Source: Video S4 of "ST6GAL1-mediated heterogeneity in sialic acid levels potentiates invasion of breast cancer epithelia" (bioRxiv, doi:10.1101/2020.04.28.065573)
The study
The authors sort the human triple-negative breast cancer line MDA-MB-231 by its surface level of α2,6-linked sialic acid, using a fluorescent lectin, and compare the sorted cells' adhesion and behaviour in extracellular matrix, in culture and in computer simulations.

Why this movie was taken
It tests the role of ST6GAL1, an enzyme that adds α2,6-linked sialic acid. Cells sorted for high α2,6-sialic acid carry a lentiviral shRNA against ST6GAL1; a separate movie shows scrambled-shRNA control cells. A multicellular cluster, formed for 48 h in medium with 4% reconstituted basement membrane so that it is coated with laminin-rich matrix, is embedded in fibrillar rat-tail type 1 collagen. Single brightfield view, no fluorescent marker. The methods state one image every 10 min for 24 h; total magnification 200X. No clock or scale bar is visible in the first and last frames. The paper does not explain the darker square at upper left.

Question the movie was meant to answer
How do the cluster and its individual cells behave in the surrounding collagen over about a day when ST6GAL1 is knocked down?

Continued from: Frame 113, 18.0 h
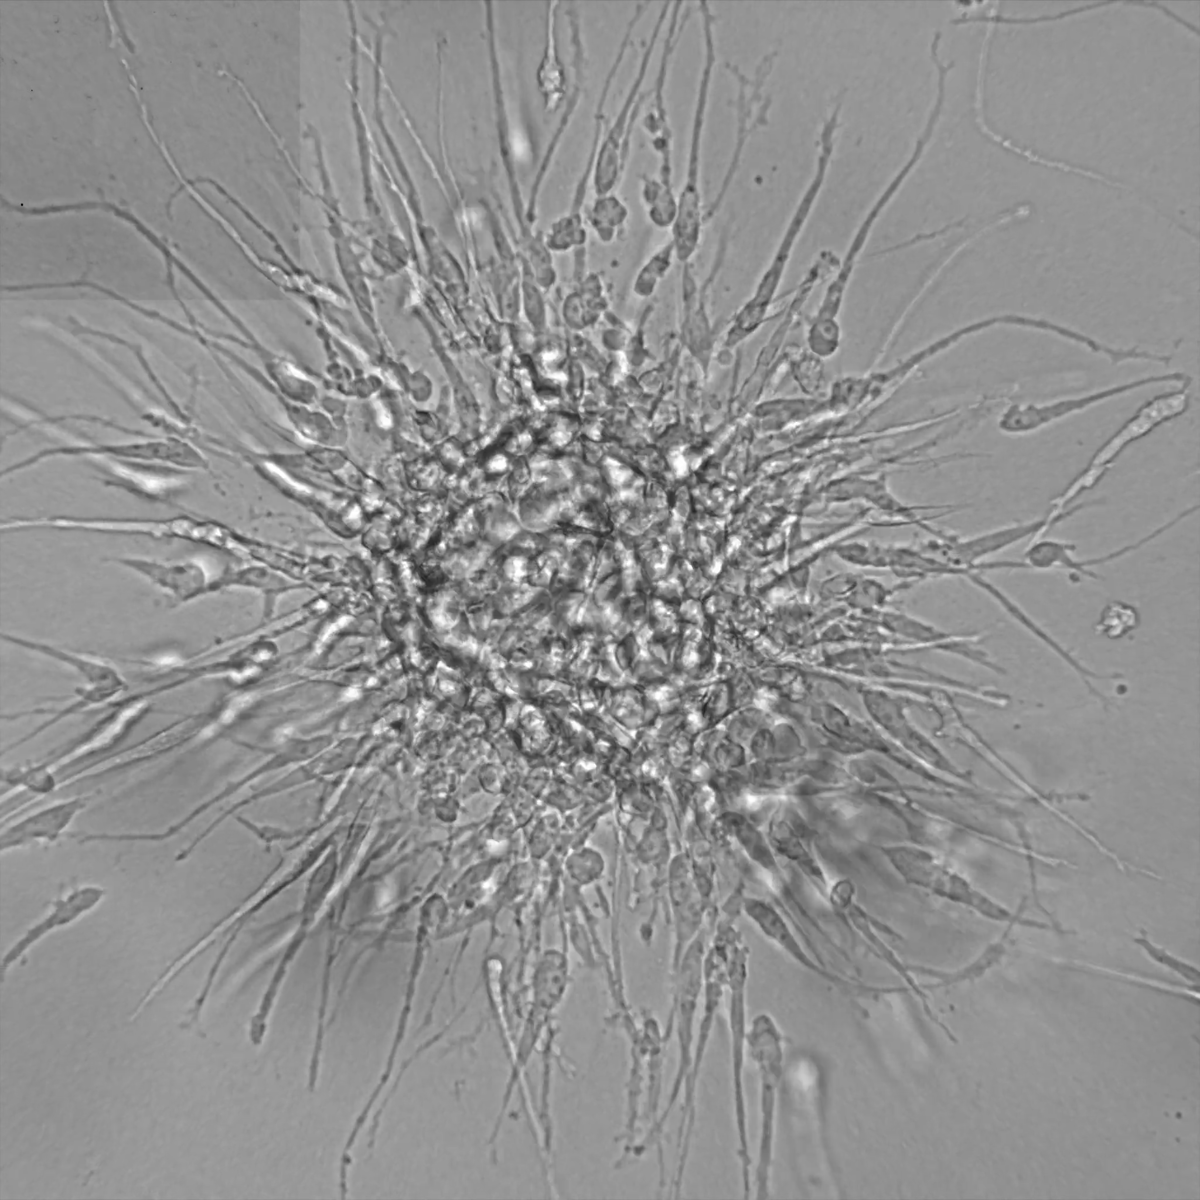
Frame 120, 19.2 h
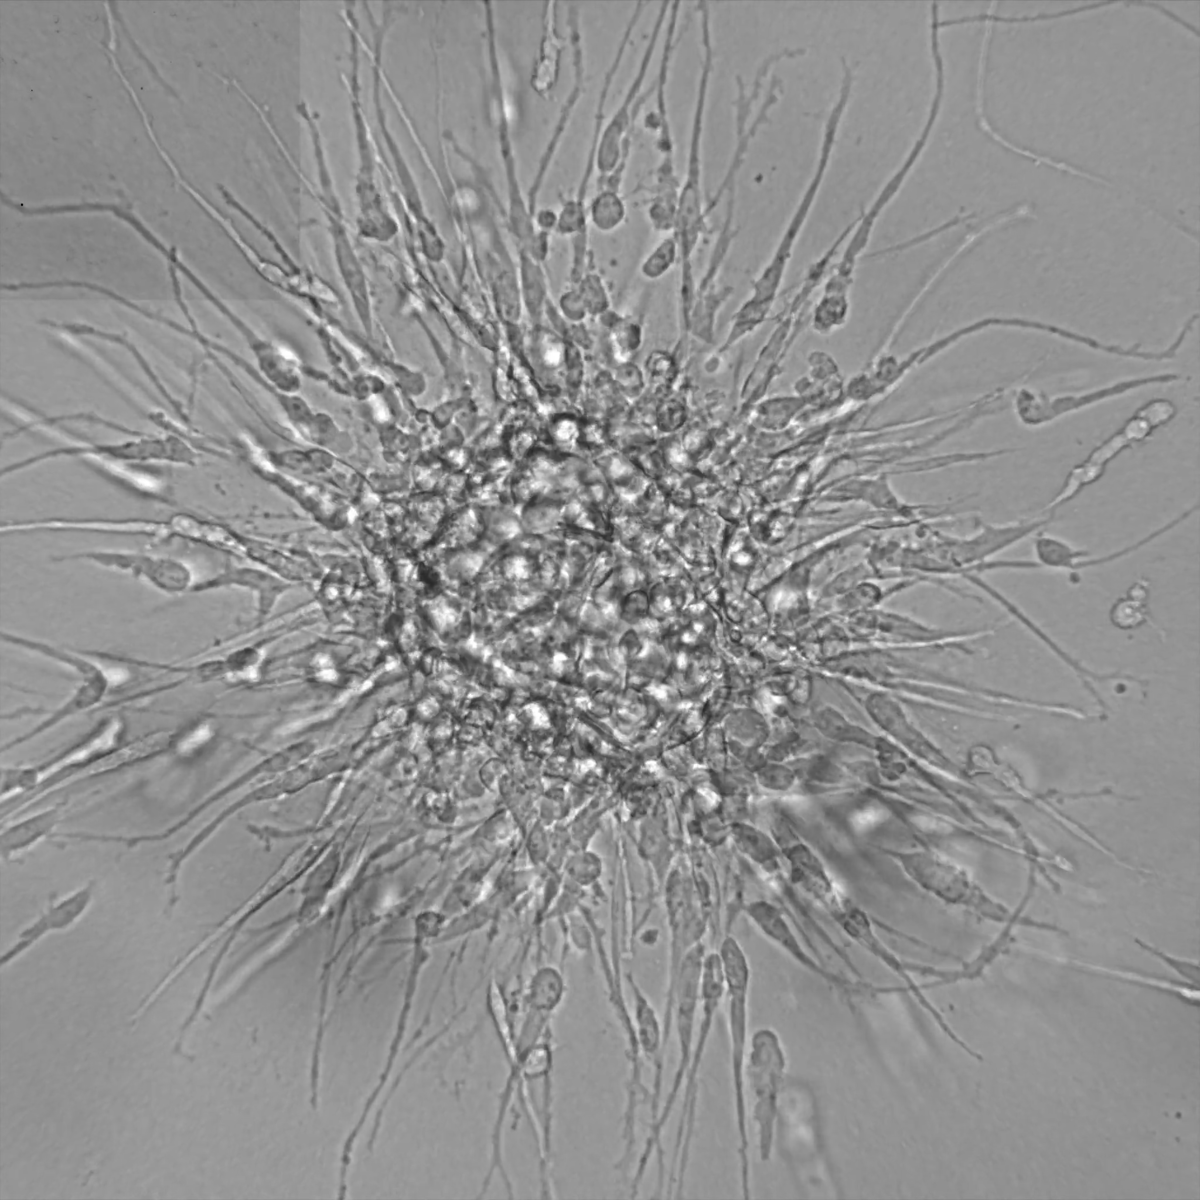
Lobed, contracted cells are recovering or moving on, so the lobing is again mostly a temporary contractile state. The forked-arm cell remains near its place but loses its even round outline, becoming a smaller body with a separate lobe and a few fine processes. This could be renewed probing of the collagen, though fragmentation during death is not excluded. On the upper flank, several lobed bodies become smoother, and others slide outward by about a body width while their fronts hold or lengthen.

On the lower side, the arm that ended in a knob has withdrawn almost entirely from view, so loss of its front grip was followed by retraction, not quick re-extension. A nearby cell with a rounded rear edges farther from the cluster. Elsewhere several fronts keep gaining, and the long arm beyond the upper rim turns sharply at its tip, perhaps following another fibre.

Rounded cells become distinct along the upper rim, suggesting loosening or rounding up, but focus also changes there. The core persists, supplying cells unevenly even late in the knockdown.

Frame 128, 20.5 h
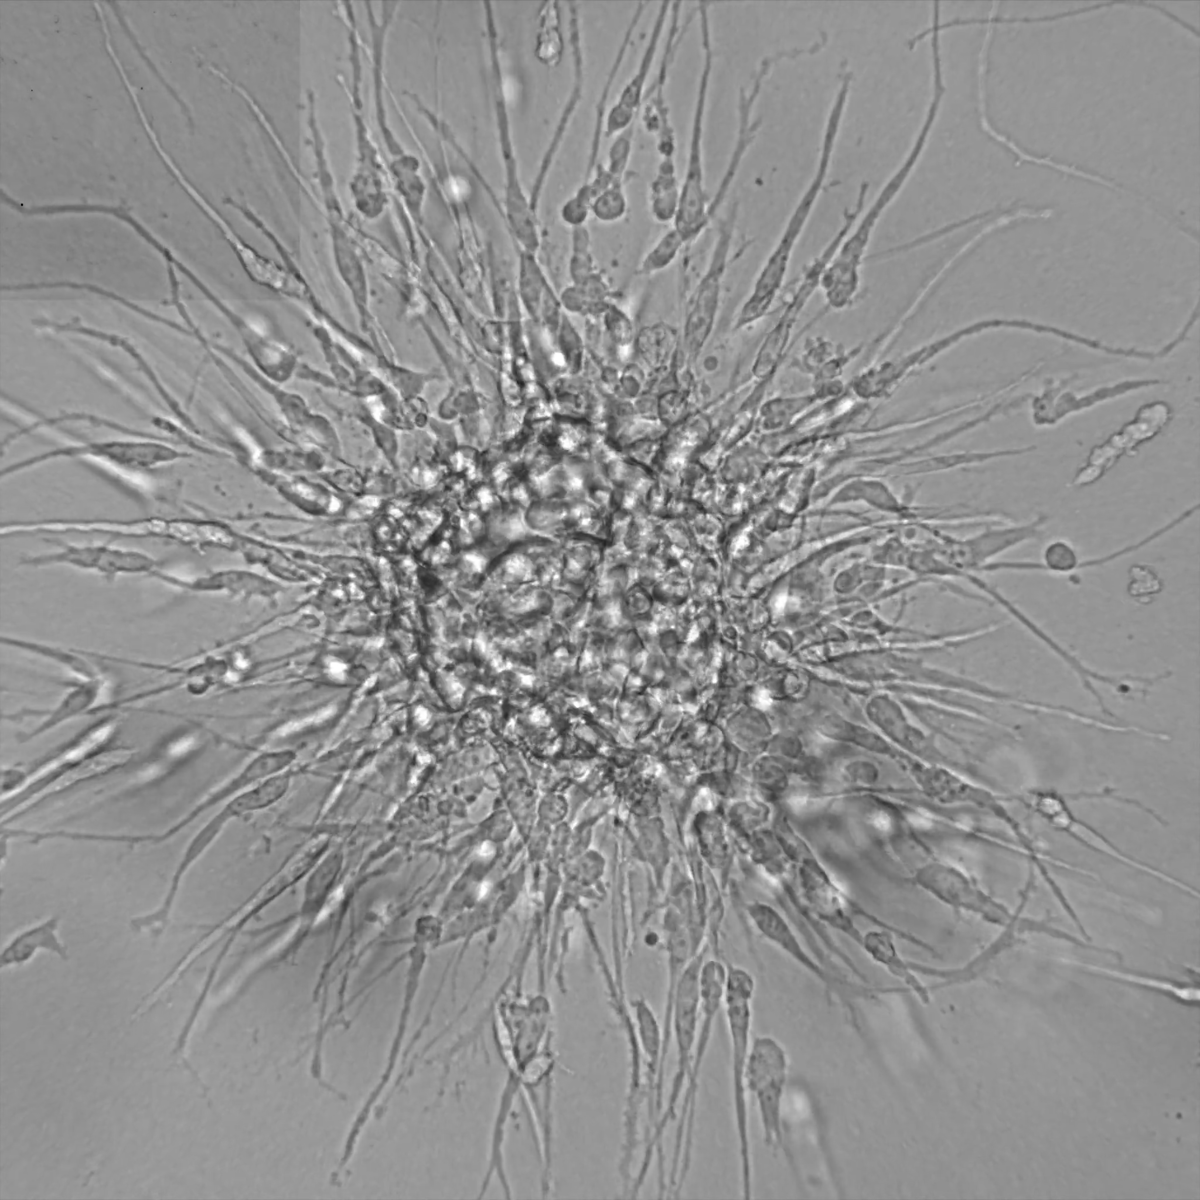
Contact between the cluster's cell and the incoming cell is breaking up. By 19.8 h the incoming cell has withdrawn its cluster-side process, and it shortens into a beaded rod, leaving clear collagen before the other's broad front. Contact repulsion is possible, as is simple loss of grip. Nearby, the cell beside the forked-arm cell rounds up by about 20.0 h, though thin processes remain on both sides, so its polarity is not lost. The forked-arm cell loses its fine processes and stays small and lobed, so my suggestion of renewed probing has not led to spreading. Its outline still changes from frame to frame, as in active blebbing, so neither death nor recovery can be called.

Elsewhere, cells keep sliding outward. Several upper-flank bodies gain one to two body widths along held fronts, and a spindle cell opposite the clump moves similarly, opening a gap behind its rear. On the lower side a body advances while its long front shortens, probably as a front grip fails. The core persists, so knockdown invasion continues cell by cell.

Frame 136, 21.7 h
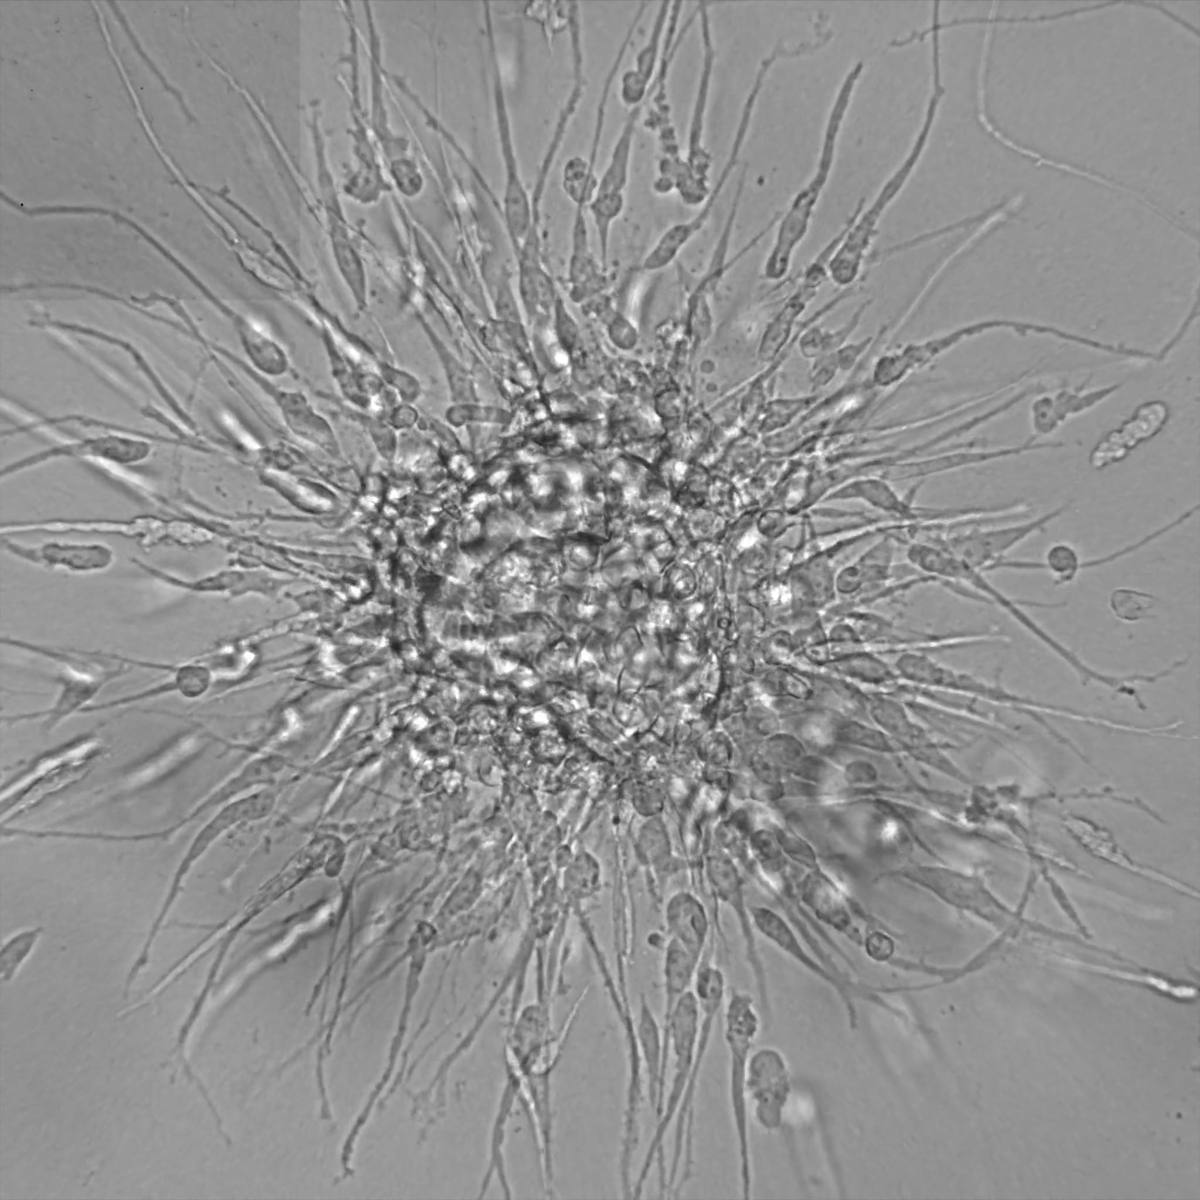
Front grips are now failing in some outer cells while others keep releasing their rears. The outgoing spindle cell beyond the rim, which runs past the incoming cell, shortens its front by about a third while its rear half stays lobed. Its tip had reached the incoming cell earlier, but open collagen now separates them, so fresh contact cannot explain the retreat; loss of grip is simpler. The broad-fronted cell does the opposite: its blunt front narrows to a taper and edges outward. The incoming cell thickens into a shorter, lobed rod. Below the cluster, a leading cell loses its outward process and becomes rounded and blebby, and another swells and rounds up with a crisp outline, possibly entering mitosis.

The forked-arm cell shows two lobes at 21.1 h, then becomes a smoother oval with a short point. Such rapid reshaping favours a living, contractile cell. Its round neighbour barely moves and keeps its thin processes.

Migration continues elsewhere: on the upper flank a long spindle cell draws in its rear by more than a body width while its tip gains little. Opposite the clump, two spindle cells advance with blunter rears. Some lower arms still lengthen. The core persists, so late knockdown invasion combines productive movement with lost polarity.

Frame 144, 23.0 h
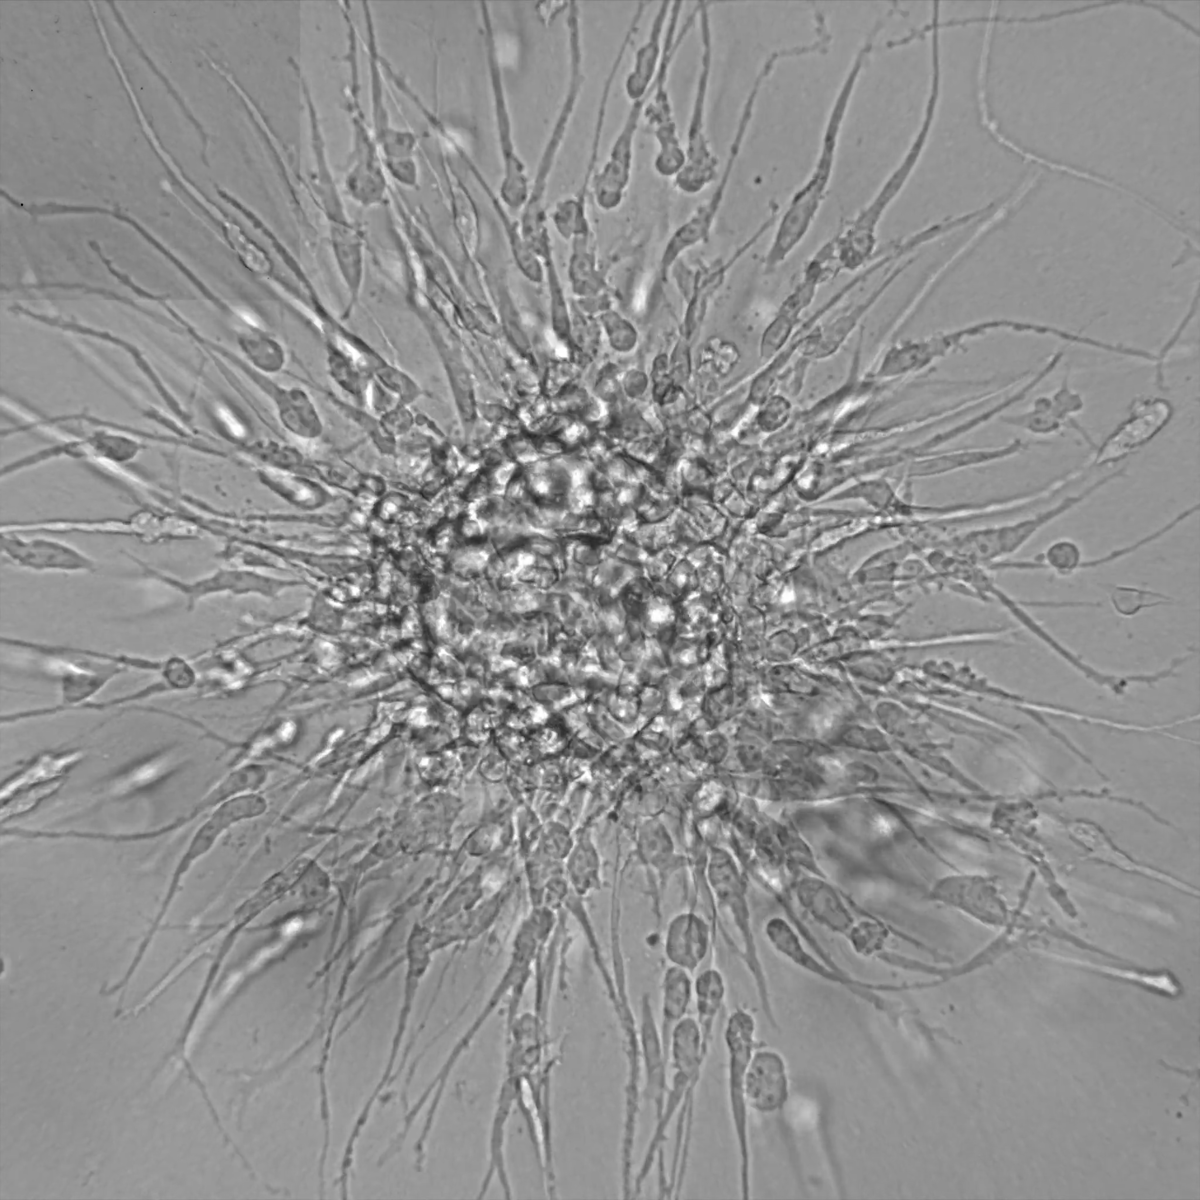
Polarity is being lost and regained by neighbouring outer cells. The outgoing spindle cell withdraws its front and gathers into rounded lobes bearing several short spikes, probably blebs with renewed probing, although early death is possible. The broad-fronted cell keeps its polarity and extends a tapered front by about two cell diameters. The incoming cell recovers: its lobed rod becomes smoother and more tapered, and by 23.0 h this front and another long cluster arm lie at its tip, at least in projection. Its earlier beading therefore looks like temporary contraction. The forked-arm cell thins into a pale, pointed outline with fine tails and a disc inside that may be its nucleus, so respreading is more likely than an emptying remnant; its round neighbour barely moves.

Below the cluster, the large cell with the crisp outline rounds further into a smooth sphere by 23.0 h, apparently free of long processes of its own, which strengthens the case for mitosis.

Migration continues elsewhere. On the upper flank, the long spindle cell pushes its tip on while its knobbed rear tapers, and opposite, a spindle cell slides outward. Some bodies on arms become shorter and rounder behind persistent fronts. The core persists; its altered texture is mostly a focus shift.

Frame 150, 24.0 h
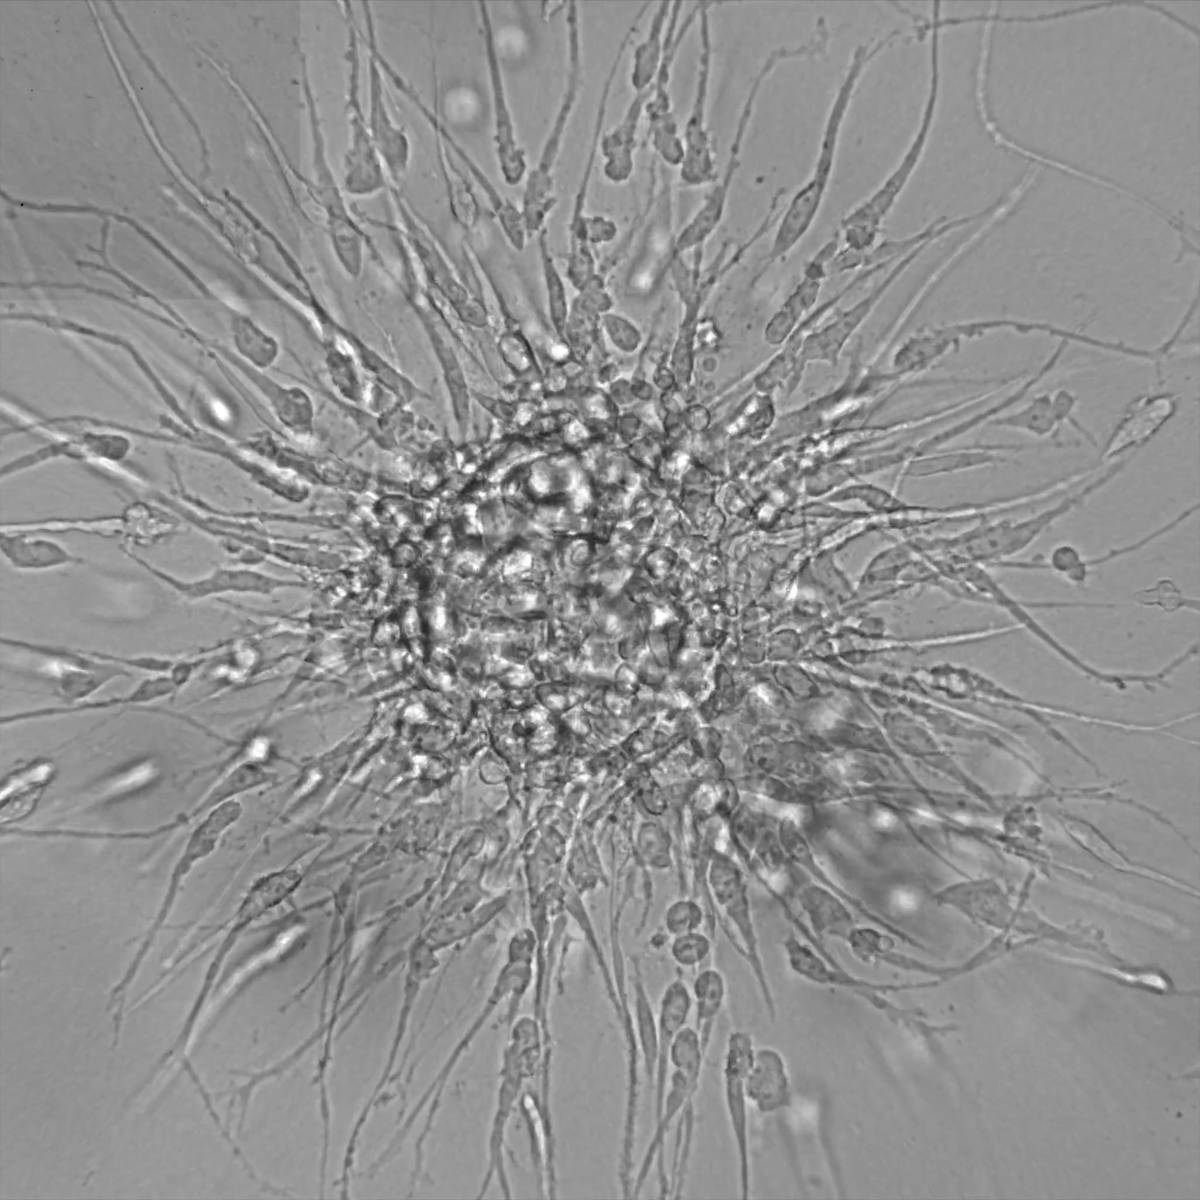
A dividing cell is now unmistakable among the invaders. Below the cluster, the large round cell shows a dark internal bar from about 23.4 h, keeps one outline until 23.8 h, then appears as two similar round bodies pressed together by 24.0 h, each with a bar of its own. That abrupt, equal split is cytokinesis in all but label, so some rounding here is mitotic, and proliferation adds cells outside the core as well as at its rim.

The forked-arm cell is alive and moving again. By 23.2 h it has respread into a spindle with long processes at both ends, and by 23.8 h its rear has shortened and its body has jumped more than a cell diameter outward behind a thick front. Its hours as a round, lobed body were therefore a reversible loss of polarity, not death. The outgoing spindle cell's lobes draw partly back into an angular body with short processes, favouring reversible blebbing there too. The forked-arm cell's round neighbour gains a small lobe, more like a bleb than an equal division.

Elsewhere, several bodies slide outward by up to a body width along held fronts. After a day the core persists within a wide corona of arms and separated cells. ST6GAL1-knockdown cells can therefore invade and detach, but whether they do so more or less than unaltered high-sialylation cells requires the scrambled control.

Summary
MDA-MB-231 cells leave the cluster by gripping collagen in front, contracting and releasing behind. Integrins, actin and actomyosin are the likely machinery, though none is labelled. The compact cluster sends out short protrusions by 0.6 h, while gel specks converge on it, more strongly nearby, suggesting traction on the fibres; this shift fades after about 2.6 h. Radial arms grow around nearly the whole rim between 1.4 and 4.3 h, before most cell bodies move. Spindle-shaped bodies enter the arms from about 4.3 h. One apparent exit at 6.3 h stays uncertain, but a cell clearly separates by 9.3 h and others follow by 11.9 h. Exit is uneven: fronts, bodies and rears advance at different times, and cells stall, round up and restart. From about 17 h more front grips fail and more outer cells become lobed, though several recover. A rim cell divides at about 11 h and an invading cell at 24.0 h. By then a wide corona of elongated, rounded and separated cells surrounds a persisting dense core.

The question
Under ST6GAL1 knockdown, the cluster keeps its core while surface cells invade radially. Most advance as elongated cells on long arms, and some detach singly. The movie answers this descriptive question clearly. The 4.3 h frame shows arms preceding bodies, 11.9 h shows separated cells, and 18.0 and 24.0 h show continued invasion with mixed cell shapes and a persisting core. Fine or out-of-focus tethers make exact counts of detached cells uncertain.

It answers only partly what ST6GAL1 does. The scrambled-control movie also shows arms, single spindle cells and a persisting core. At the same stated interval, the area enclosed by the knockdown fringe grows about 3.4-fold by 4.3 h, against about 2.4-fold in the control, while arm reach is similar by 6.3 h. That hints at an earlier, fuller fringe after knockdown, but there is one cluster of each, they differ in starting size and focus, and residual enzyme is unknown.

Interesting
1. Rear release may limit exit. The lone spindle cell's stuck rear pulls in mostly between 13.4 and 13.7 h, leaving a speck. Tension may build until an adhesion fails or membrane tears. The snap is clear, its cause moderately likely. Test with labelled paxillin and membrane, traction microscopy and mild myosin inhibition, in knockdown and control.

2. Outer cells lose and regain polarity. The forked-arm cell withdraws its last process by 17.4 h, stays round or lobed for hours, then respreads into a spindle by 23.2 h and moves outward by 24.0 h. Reversible blebbing after adhesions fail, or contractile stress, could cause it. I am confident of reversibility in this cell, not of any link to sialylation. Test with F-actin and death reporters, and ST6GAL1 rescue.

3. Cells divide while invasion proceeds. A rim cell's dark bar splits in two at 10.8 h and two bodies follow by 11.1 h; a second shows such a bar from 11.6 to 12.4 h; below the cluster a sphere becomes two similar bodies at 24.0 h. Division could therefore enlarge the corona without further exit. In other work many of these cells stay elongated through mitosis in 3D collagen [PMC4872764], so rounding alone may undercount it. Test with a histone reporter, lineage tracking and cell-cycle arrest.

